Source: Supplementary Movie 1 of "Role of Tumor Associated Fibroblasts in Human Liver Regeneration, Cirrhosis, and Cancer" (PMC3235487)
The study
The authors culture primitive mesenchymal-type cells, which they call multipotent adult stem cells (MASCs), from human liver samples (hepatocellular carcinoma, cirrhotic, and non-cirrhotic non-neoplastic). They compare their markers, growth and differentiation, and test the effect of medium conditioned by liver cancer cell lines.

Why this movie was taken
It is a functional assay on MASCs kept in a myogenic differentiation medium. Live cells were loaded with Fluo-4, a calcium dye (green, brighter when intracellular calcium rises), then washed and imaged on an inverted fluorescence microscope at 400x. No stimulus is mentioned. The text places the movie with cells from neoplastic or cirrhotic livers, but does not say which sample. Single green panel. The methods give one image every 5.6 s for 90 s; the file has about 100 frames, so its real frame interval is uncertain, and no clock is printed. Scale bar 75 µm.

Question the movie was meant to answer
How does the Fluo-4 signal behave over time in individual cells under these conditions?

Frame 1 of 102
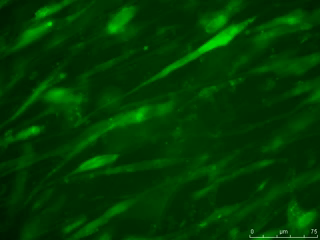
These are mesenchymal-type cells from human liver, held in myogenic medium and now lying as long, tapering spindles in roughly parallel alignment, as crowded fibroblast- or myoblast-like cells do; shape alone cannot show that they have become muscle. In resting cells of this kind, pumps in the plasma membrane and endoplasmic reticulum keep cytosolic calcium near 100 nM. Other work shows that calcium can rise in seconds when IP3 or ryanodine receptors open the internal stores or when membrane channels admit it, and that the pumps then clear it. Mesenchymal stem cells can do this spontaneously, whereas muscle-like cells may also couple calcium to excitation and contraction. With no stimulus mentioned, the movie probes whether individual cells generate such transients on their own, and whether neighbours fire together.

At this moment the cells differ widely in Fluo-4 signal: one long spindle is bright from its swollen body into its thin process, several others are moderately bright, and many are barely above background. The bright spindle may be in mid-transient, but Fluo-4 is not ratiometric, so greater dye loading, cell thickness or focus could explain it equally well. Small bright puncta probably mark dye trapped in vesicles. Only a change within the same cell will reveal calcium signalling.

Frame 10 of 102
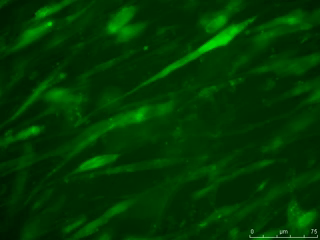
One cell now raises its calcium on its own, and the rise sweeps along it: the dim cell touching the oval cell stays at baseline through frame 2, then brightens by about half at the end tucked against the oval cell by frame 3. Its far tip follows one to three frames later, and the whole cell peaks near frames 4 to 6, about 60% above its start. By frame 10 it has already lost about a quarter of that gain. A front moving along a cell fits a regenerative release, in which calcium opens neighbouring IP3 or ryanodine receptors, or entry through membrane channels, before pumps catch up; the movie cannot tell these apart. The adjoining oval cell does not brighten with it, so this rise shows no spread through that contact yet.

The blurred cell at left loses nearly a fifth of its signal while dim parts of the field lose only about 4%, so its calcium is probably falling from an earlier rise, or it is losing dye. The long spindle's body stays bright and almost level, which weakens the idea of a brief transient and favours heavy dye loading, thickness or sustained calcium. Its thin process becomes slightly brighter over the stretch nearest the body. A narrow segment along the thick cell's tapering tail also begins a small rise.

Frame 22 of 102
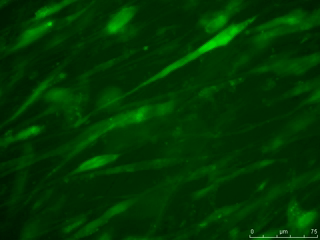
The first responder now completes a calcium transient: the cell touching the oval cell fades from clearly outlined at frame 10 to its starting level by about frame 18, and settles a little lower by frame 22. Dim parts of the field lose only about 2% meanwhile, so bleaching is an unlikely cause. SERCA pumps returning calcium to the endoplasmic reticulum, with plasma-membrane extrusion, probably drive this fall, which is much slower than the rise.

As it finishes, two other cells raise their calcium almost together. The oval cell starts at frame 18 at the end touching the first responder, and by frame 22 is roughly 5 to 8% brighter there and along its middle, with its upper end only beginning to follow. The rounded cell crossed by the long spindle's thin process starts at frames 18 to 19 along the edge the process enters on its way to its far end, then fills across within four to five frames, gaining about 13%. The lag of some 15 frames behind the first responder could mean a slow signal across its contact with the oval cell, but coincidence is equally possible, and the rounded cell lies about 80 µm from the oval cell.

A segment along the thick cell's tapering tail also completes a small rise, peaking near frame 13 at just under 20% and recovering by frame 22. The blurred cell at left keeps dimming. The activity still looks like staggered local events, which do not by themselves indicate muscle excitability.

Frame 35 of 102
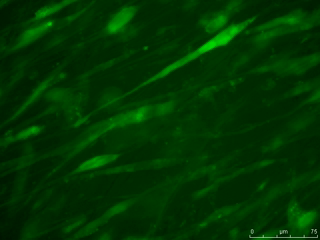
The second responder now clears its calcium: the rounded cell crossed by the long spindle's thin process peaks near frame 23 and fades in small steps to its starting level by about frame 35. Its rise took four to five frames and its fall about a dozen, the same fast-up, slow-down shape as the first cell but with a smaller change, as expected if a brief release or entry is followed by pumping. Defocus makes its true amplitude unreadable.

The oval cell goes through the same sequence. Its small rise reaches its upper end by about frame 25, then the cell loses about a tenth of its signal by frame 35 while dim parts of the field lose 2 to 3%, so it is a slow responder and not a steady reference. A faint process roughly 60 µm from the thick cell's blunt end also rises by about 10% at frames 29 to 30 and fades again. The blurred cell to the left keeps dimming, which fits a long recovery, though dye loss from that cell remains possible.

The far end of the spindle's thin process, beyond the rounded cell, brightens by about 4% while the field dims. Fading haze can improve contrast but cannot add signal, so a small local calcium rise, dye moving outward or a slight focus change is more likely. The spindle's body shows no matching rise.

The first responder stays near baseline, so no repeat oscillation has yet appeared.

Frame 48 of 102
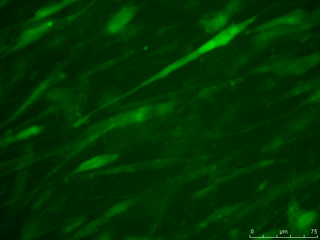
The culture is quieter but not silent: a dim cell just beyond the long spindle's body, on the side away from its thin process, raises its calcium in the last few frames. The rise begins at frame 45 at the cell's outer end and reaches the end nearer the spindle by frames 47 to 48, crossing about 25 µm and lifting the signal by roughly a fifth. This sweep again fits calcium released or admitted at one site recruiting channels farther along. The neighbouring spindle shows no matching rise. A small cell at the opposite lower edge of the culture also gains nearly a tenth from about frame 44.

The earlier responders keep recovering. The rounded cell crossed by the spindle's process loses a little more signal. The oval cell falls by about 14% at its brighter end and the blurred cell at left by a similar share, against only 2 to 3% in dim parts of the field, so continued clearance or dye loss from these cells is more likely than general fading alone.

The first responder has not fired again. Its stores may still be refilling or its release channels recovering, or its trigger may simply be rare; this movie cannot separate these. The long spindle stays bright in its body and thin process, further favouring a stable difference in loading, thickness or resting calcium. Activity so far is staggered, with no sign of coordinated firing.

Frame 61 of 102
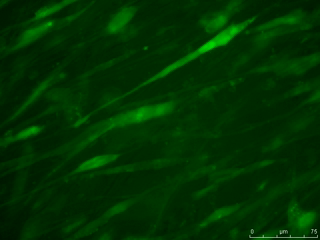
The thick cell alongside the long spindle's thin process now sends a calcium wave along its end segment. The rise starts near the blunt tip at about frame 49, crosses the dim band by frames 50 to 51 and reaches the bright spot at about frame 52, advancing steadily at about 9 µm per frame. It is strongest in the dim band, which gains up to 70%, and weakens to a few percent just past the bright spot. Calcium released at one site probably opens neighbouring IP3 or ryanodine receptors until the wave dies out. The front does not pause at the band and the gain peaks there, so a boundary between two coupled cells at that place is unlikely. If the frames share out the stated 90 s, the speed is about 10 µm/s, and at 5.6 s per frame it is under 2 µm/s; 2 to 30 µm/s is reported for smooth muscle waves (PMC3567057).

A spindle near the lower edge fires abruptly at frames 57 to 58, gaining about a third in two frames. A faint process about 50 µm above it follows at frames 59 to 61, its signal up by about a fifth; a passed-on signal or coincidence would both fit.

The dim cell beyond the long spindle's body meanwhile recovers by about frame 55. The first responder stays low and the long spindle nearly steady, so the culture shows staggered local activity, not field-wide firing.

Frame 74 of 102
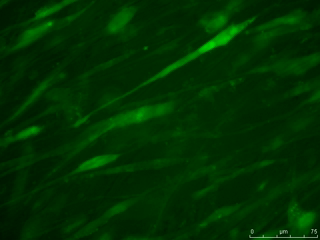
The cells that rose in the last interval are now clearing calcium. The thick cell beside the long spindle's thin process returns to its pre-rise level at the blunt end by frame 74 and about halfway back in the dim band, which begins to show again. Its compact bright spot persists as it also nears its earlier level, so that spot is probably a thicker or more heavily loaded region, not a continuing release site. The tapering body behind the spot holds its level while the field dims slightly, perhaps because a weak remnant of the wave is still creeping inward. The fall takes many times longer than the filling of the band, as expected if pumps work against a brief release or entry.

The faint process above the lower-edge spindle first climbs a little further, peaking near frames 64 to 65 about a quarter above its start, then returns to its starting level by frame 74. Its transient is thus nearly as large, in relative terms, as that of the spindle below it, which dims step by step over the same frames and is close to recovery.

The thin strip running on from the thick cell's blunt end dims with that end, so no signal passes onward there. The oval cell loses another tenth of its signal while the long spindle's body loses only about 3%, similar to the dim field. The first responder still has not fired again.

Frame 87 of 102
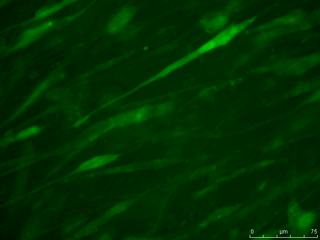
The thick cell beside the long spindle's thin process finishes its calcium recovery, and no cell clearly starts a new rise. The dim band drops below its pre-rise level by about frame 87 and the blunt end goes a little lower than before the wave, with the band distinct again by about frame 81. The whole transient, from first rise to full recovery, has therefore lasted roughly 35 frames, of which the rise took about five, as expected if pumps need far longer to clear calcium than channels need to release it.

The band returns in the same place it held before the rise, so it is probably a fixed feature, such as a region with less dye in the light path between brighter parts or overlapping material. It did not hold back the wave, which was strongest there, so the reading of a wave within one continuous segment still stands.

The spindle near the lower edge also drops slightly below its pre-rise level, more slowly than before. The oval cell goes on fading by several percent, more than the long spindle or the dim field, so either its resting calcium is still settling or it is losing dye. The first responder remains silent, so regular oscillation is still not seen.

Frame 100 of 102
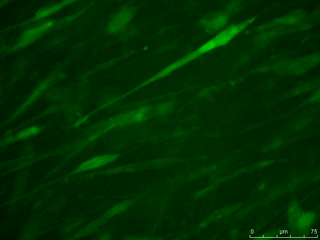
The culture ends in a quiet interval: no cell clearly starts a calcium rise, and the thick cell beside the long spindle's thin process has already recovered. Its blunt end, dim band and bright spot each lose another 5 to 9%, but the tapering body behind them and the oval cell lose about as much, so bleaching or dye loss is a better explanation than the last of the transient. The long spindle loses about 3%.

The first responder's tip brightens by about 8% at frames 87 to 90 and fades again. This could be a small local release, but the patch is only a few micrometres across and blocky in the compressed image, so it does not count as a repeat.

Over the whole movie, then, about a dozen places in the culture raised calcium at different times with no stimulus mentioned, and none clearly repeated. Undifferentiated human mesenchymal stem cells loaded with Fluo-4 also oscillate asynchronously, with about 128 s between peaks in one example (PMC4999807), so a recording of 90 s could miss a second peak. The activity does not show muscle function: no cell visibly shortens, and such transients do not need a muscle phenotype. Depolarising the cells or blocking ryanodine or IP3 receptors would be needed to identify the calcium source.

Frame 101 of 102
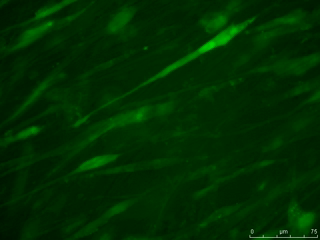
The cells do not visibly change their calcium over this single frame step. The thick cell beside the long spindle's thin process keeps its dim band and compact bright spot, and the long spindle, the oval cell and the earlier responders hold their levels. The slow declines still under way in some cells amount to well under 1% per frame, so one step should show almost nothing. An abrupt onset like the first responder's, which lifted its signal by about half in one frame, would have shown, and none appears; a gradual rise could still be missed.

The lasting differences in Fluo-4 signal between cells therefore probably reflect loading, thickness or resting calcium, with transients superimposed in a minority of them.

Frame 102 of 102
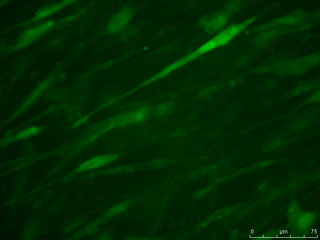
The cells show no calcium event in this last frame step, although the whole image becomes dimmer. The long spindle, the oval cell, the thick cell and the empty-looking areas between them all drop by nearly the same small amount, and so does the printed scale bar, so the change comes from the image and cannot be read as calcium clearance or bleaching. Relative to one another the cells keep their Fluo-4 signal: the thick cell still has its dim band and compact bright spot, and the early responders stay low.

The recording therefore ends between events, with pumps and leaks probably close to balance in most cells. Because each responder showed at most one clear transient, the movie cannot tell a rare, random trigger from an oscillation with a period longer than the recording. The stable differences between cells likewise cannot be turned into resting calcium levels without a ratiometric dye or calibration.

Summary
These liver-derived mesenchymal cells keep cytosolic calcium low by pumping it into the endoplasmic reticulum and out of the cell. Occasional release from stores or entry through channels raises it. With no stimulus mentioned, cells at about a dozen places showed transients at different times, given here in frames because the interval is uncertain. The dim cell touching the oval cell rose at frame 3, peaked at 4 to 6 about 60% up, and recovered by about 18. The oval cell and the rounded cell crossed by the long spindle's thin process then rose modestly from 18 to 19 and declined after about 23 to 26. A dim cell beyond the long spindle's body rose at 45 to 48. The thick cell's end segment carried a wave from 49 to 53 and recovered by about 85. A spindle near the lower edge fired at 57 to 58, and a faint process above it at 59 to 64. A blurred cell at left faded from the start and had lost most of its signal by 35. By frame 100 the long spindle's body had dimmed about 24%, little more than the roughly 18% of dim areas, while the oval cell lost a third to a half.

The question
The movie answers the question partly. Most cells keep a slowly falling Fluo-4 signal, while a minority show single, staggered transients that usually rise within about one to five frames and recover over ten or more. In several of them the rise sweeps along the cell: along the first responder, the dim cell beyond the spindle's body, and the thick cell, where it advances about 9 µm per frame. No cell clearly repeats and no field-wide wave appears. Human mesenchymal stem cells elsewhere oscillate asynchronously, with about 128 s between peaks in one example (PMC4999807), so a recording of 90 s may be too short to see repeats. Defocus, slow bleaching, an uncertain interval and uncalibrated dye limit amplitudes and rates. The last frame is dimmer as an image, including its scale bar. The movie does not establish calcium source, muscle differentiation or an effect of the liver's disease state.

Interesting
1. The long spindle's thin process brightens progressively outward, nearest the body by about frame 10, at the rounded cell by 16 to 22 and at its far end by 35 to 40. The gain over its surroundings then lasts, while the body never rises. Its raw signal increases, so fading haze cannot be the whole cause. A slow local calcium rise, dye moving outward or a focus shift could explain it. Confidence in the gain is moderate, in its cause low. Confocal imaging with a calcium-insensitive reference dye would test this.

2. The thick cell's wave crosses its dim band without pausing, is strongest there and nearly dies at the bright spot. This favours one continuous segment over two cells coupled at the band. The sequence is fairly certain, the mechanism uncertain. A membrane label, faster imaging, and gap-junction, IP3-receptor or ryanodine-receptor blockers would help.

3. The oval cell begins its small rise at the end touching the first responder, about 15 frames after that cell fired. A delayed signal across the contact is possible, but the rounded cell, about 80 µm away, starts at nearly the same time. Confidence in the link is low. Gap-junction or purinergic blockers, and many such pairs, would test it.

4. The blurred cell at left loses most of its signal by frame 35 while the long spindle stays bright. It may be recovering from an earlier transient or from washing, or it may be losing dye. Confidence in the selective loss is fairly high, in its cause low. A longer baseline, a reference dye and a final ionophore calibration would distinguish these.

